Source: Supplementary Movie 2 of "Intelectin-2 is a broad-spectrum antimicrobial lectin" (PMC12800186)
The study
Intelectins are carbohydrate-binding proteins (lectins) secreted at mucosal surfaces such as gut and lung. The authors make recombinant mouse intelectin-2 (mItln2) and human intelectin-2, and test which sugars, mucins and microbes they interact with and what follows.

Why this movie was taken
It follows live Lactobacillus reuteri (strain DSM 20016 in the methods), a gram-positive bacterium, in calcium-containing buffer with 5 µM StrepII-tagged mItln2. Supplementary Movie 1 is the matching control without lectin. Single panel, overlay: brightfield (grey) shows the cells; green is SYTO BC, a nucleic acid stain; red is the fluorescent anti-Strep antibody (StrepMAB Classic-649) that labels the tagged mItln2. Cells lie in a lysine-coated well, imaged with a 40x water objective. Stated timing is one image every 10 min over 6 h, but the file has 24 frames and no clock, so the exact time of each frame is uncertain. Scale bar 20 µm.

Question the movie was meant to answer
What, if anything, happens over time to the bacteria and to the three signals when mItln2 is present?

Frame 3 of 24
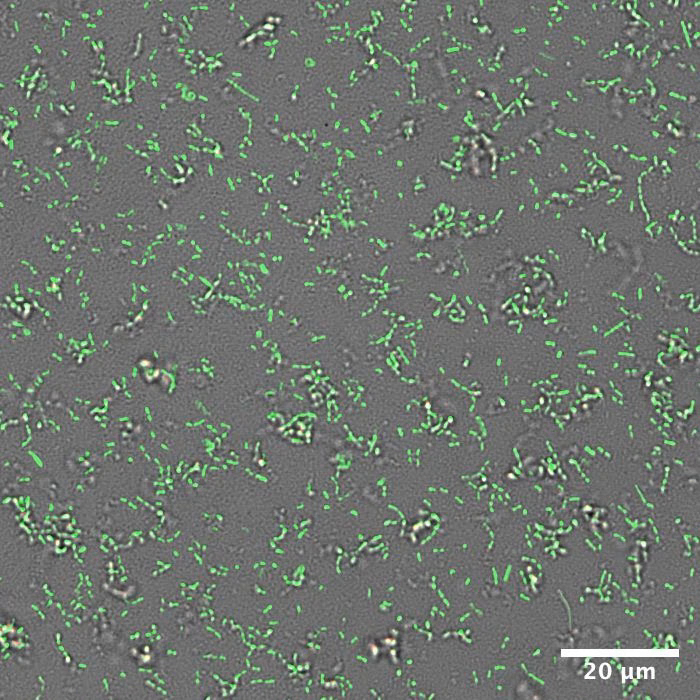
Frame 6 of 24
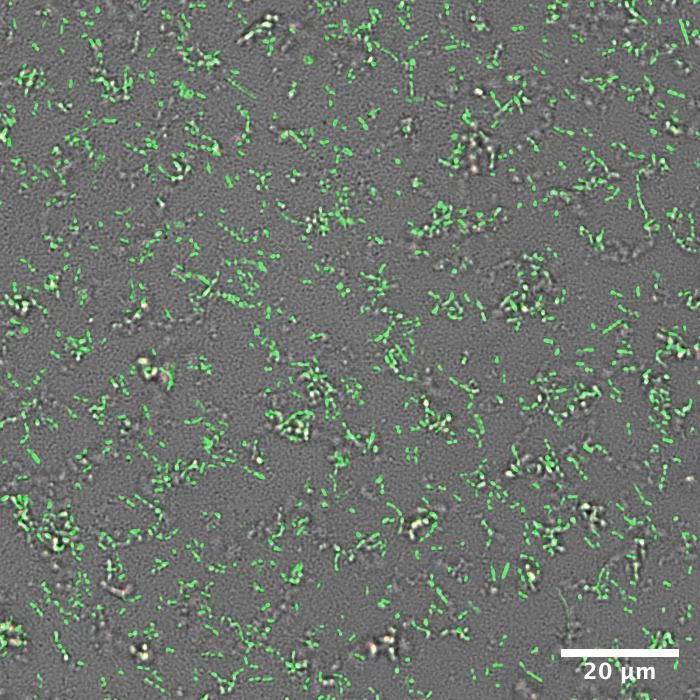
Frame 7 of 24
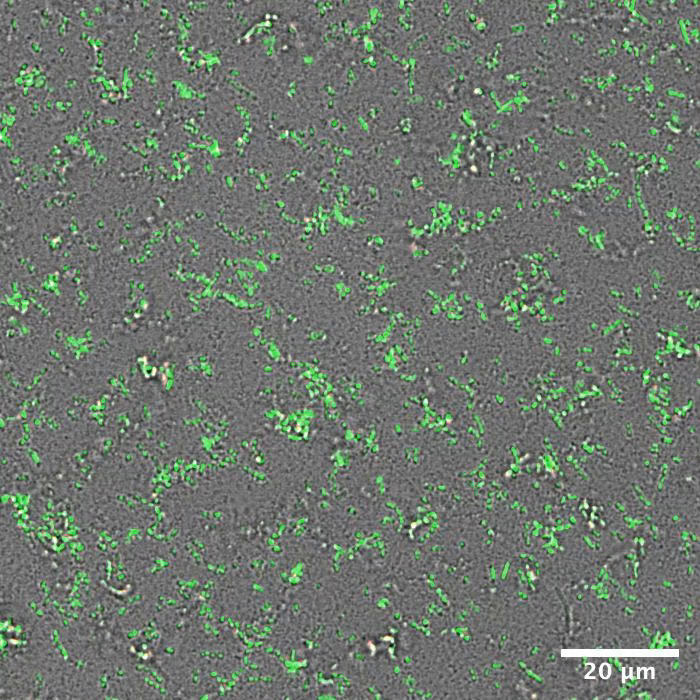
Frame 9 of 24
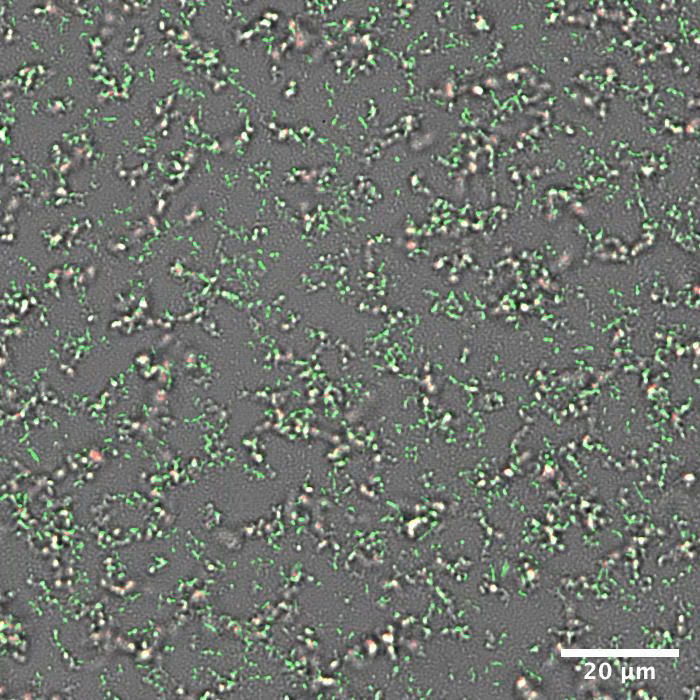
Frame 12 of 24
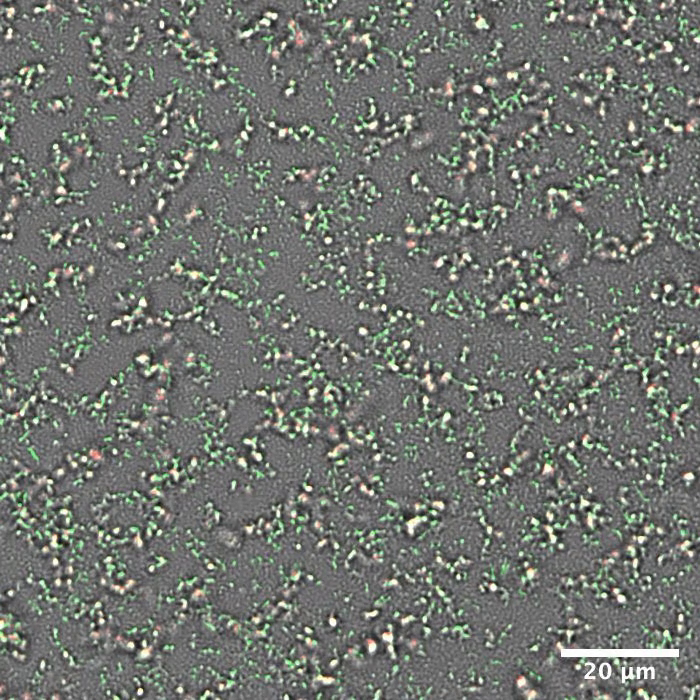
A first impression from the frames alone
Ghostly strings stay over the same spot for several frames before they sharpen into labelled bacterial chains. Seen: faint curved strings appear in gaps by about frames 3 to 6. At frame 9 a sharp string of bodies, some with anti-Strep signal, lies along nearly the same path as the faint one, then keeps its shape to the end. Known: a freely suspended bacterial chain should drift and rotate by many cell lengths between images minutes apart. Inference: these chains were probably already tethered, either to attached cells or within an aggregate above the layer, and then collapsed onto the surface or came into focus. An open, mItln2-bridged scaffold above the first layer would explain both the hovering and the later stability better than single cells settling at random. A focal change at frame 9 probably accounts for some of the sudden sharpening.

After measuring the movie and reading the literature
Hovering bacterial strings sharpen when focus moves
With the lectin present, faint strings and blobs of bacteria arrive early in gaps and mostly stay put (121 of 130 sites still occupied at frame 9), but their sudden sharpening coincides with a measured change of focus, so the movie does not show them dropping onto the glass and does not show that the lectin holds them.

What is missing comes first. No z-stack, chelation, sugar competition, flow test or second treated recording exists among the movies. The untreated well speaks partly against the reader: 7 of its 8 faint sites also stayed put (random 6%). It is so crowded (gaps 3-4% of the field against 41-43%) that strings cannot be tested there.

The observation is confirmed. The named string is absent in frame 1, faint from frames 2-3, and sharp on the same path from frame 9 on. Across the field, 121 of 130 faint sites from frames 3-6 were still occupied at frame 9 (random 29%, max 42%), and 99 of 130 were strong (random 8%). Away from cell halos it is 44 of 46 and 42 of 46. Most sites are short blobs; strings are the minority. Positions are tight from frame 6 on but looser before: 63% within 2 px from frame 3 to 6. Free cells should wander many micrometres in minutes (established physics), so the sites were held; by what is untested.

The sharpening is largely a focus event. Isolated attached cells lose or invert brightfield contrast in frames 2, 7 and 8 and regain it at frame 9 with a different profile. In 104 of 130 sites this one step exceeded all change over frames 3-8. In Movie 3, the same recording, both colours rise at 76 of 130 sites while the green of attached cells falls in 131 of 187. That suggests the plane moved towards material slightly off the first layer (inference; direction unmeasured).

Several results go against a purely optical account: 72 of 130 sites brightened before the step, 10 were already strong, and 33 of 130 gain neither colour in Movie 3. Frame 9 shows attached cells nearly as well as frame 1, so any height is small. Slow descent and continued arrival are therefore not excluded. Some gain of red between frames 1 and 9 may also be real. My proximity test for tethering failed and is withdrawn.

The paper uses these movies for loss of integrity, does not mention the strings, and says agglutination was not observed with mItln2. Fig. 4D shows the same sparse-to-dense change without a focus note. Fig. 3B does show a lectin-rich clump in fecal bacteria with calcium. Galectin-2 agglutinating H. pylori and settling clumps are the nearest known cases. What is left is modest: a tracked, held-in-place arrival and a warning that the frame 8-9 change needs a focus check.

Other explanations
1. Slow descent or collapse onto the glass: about 15%. For: 72 of 130 brighten over frames 3-8; lateral position is loose from 3 to 6. Against: the main step coincides with refocus; attached cells lose green as the sites gain it.
2. On the glass from arrival, only defocused: about 15%. For: frame 9 shows attached cells and strings both with good brightfield contrast. Against: in frames 3-6 attached cells are sharp and green while the sites are faint and not green.
3. Empty 'ghost-like' cells, as in the paper: about 10%. Against: empty at frame 1, and green rises by more than 2 at 88 of 130 in Movie 3. For: 33 of 130 gain neither colour.
4. Noise, compression or halo: under 5% (44 of 46 sites away from halos still hold).
Separate question, cause: ordinary chains or clumps sticking to lysine or to other cells with no lectin bridging is at least as likely as bridging. For: 7 of 8 untreated sites stay put. Against, weakly: clustering at frame 1 is 1.25 with lectin, 1.00 without; densities differ.

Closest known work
Nearest opened: PMC12800186 (source; opened): same recording; binding, killing and ghost-like cells; denies agglutination by mItln2. Left as new: only the position-keeping of early faint sites (121 of 130) and the focus step at frame 9.
PMC11354322 (opened, passages): galectin-2 agglutinates and kills H. pylori, galactose-dependent. Same kind of lectin action; different lectin and microbe, no tracking in the passages read.
PMC6605025 (opened, passages): review; clumps form in suspension and settle, or attached cells recruit others. Explains the arrival without a lectin.
PMC6519844 (search result only): IgA enchains dividing bacteria; needs growth.

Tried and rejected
Tethering by proximity: 93% of sites lay within 6 px of attached cells against 62% at random, but sites hug the mask edge at every mask width (120/130, 72/77, 44/46 within 3 px), so the mask clips them and the test is withdrawn. Registration with a wrong frame 1 offset, redone. Whole-image shift test, replaced. 'Red at frame 9 is only optical' was too strong and is withdrawn: structures already raised at frame 1 have red 1.33 there, 1.21 at frame 8, 2.29 at frame 9, and frames 1 and 9 are similarly focused, so some red gain may be real; only its timing is uncertain. Pair clustering is weak: the peak counter may include noise.

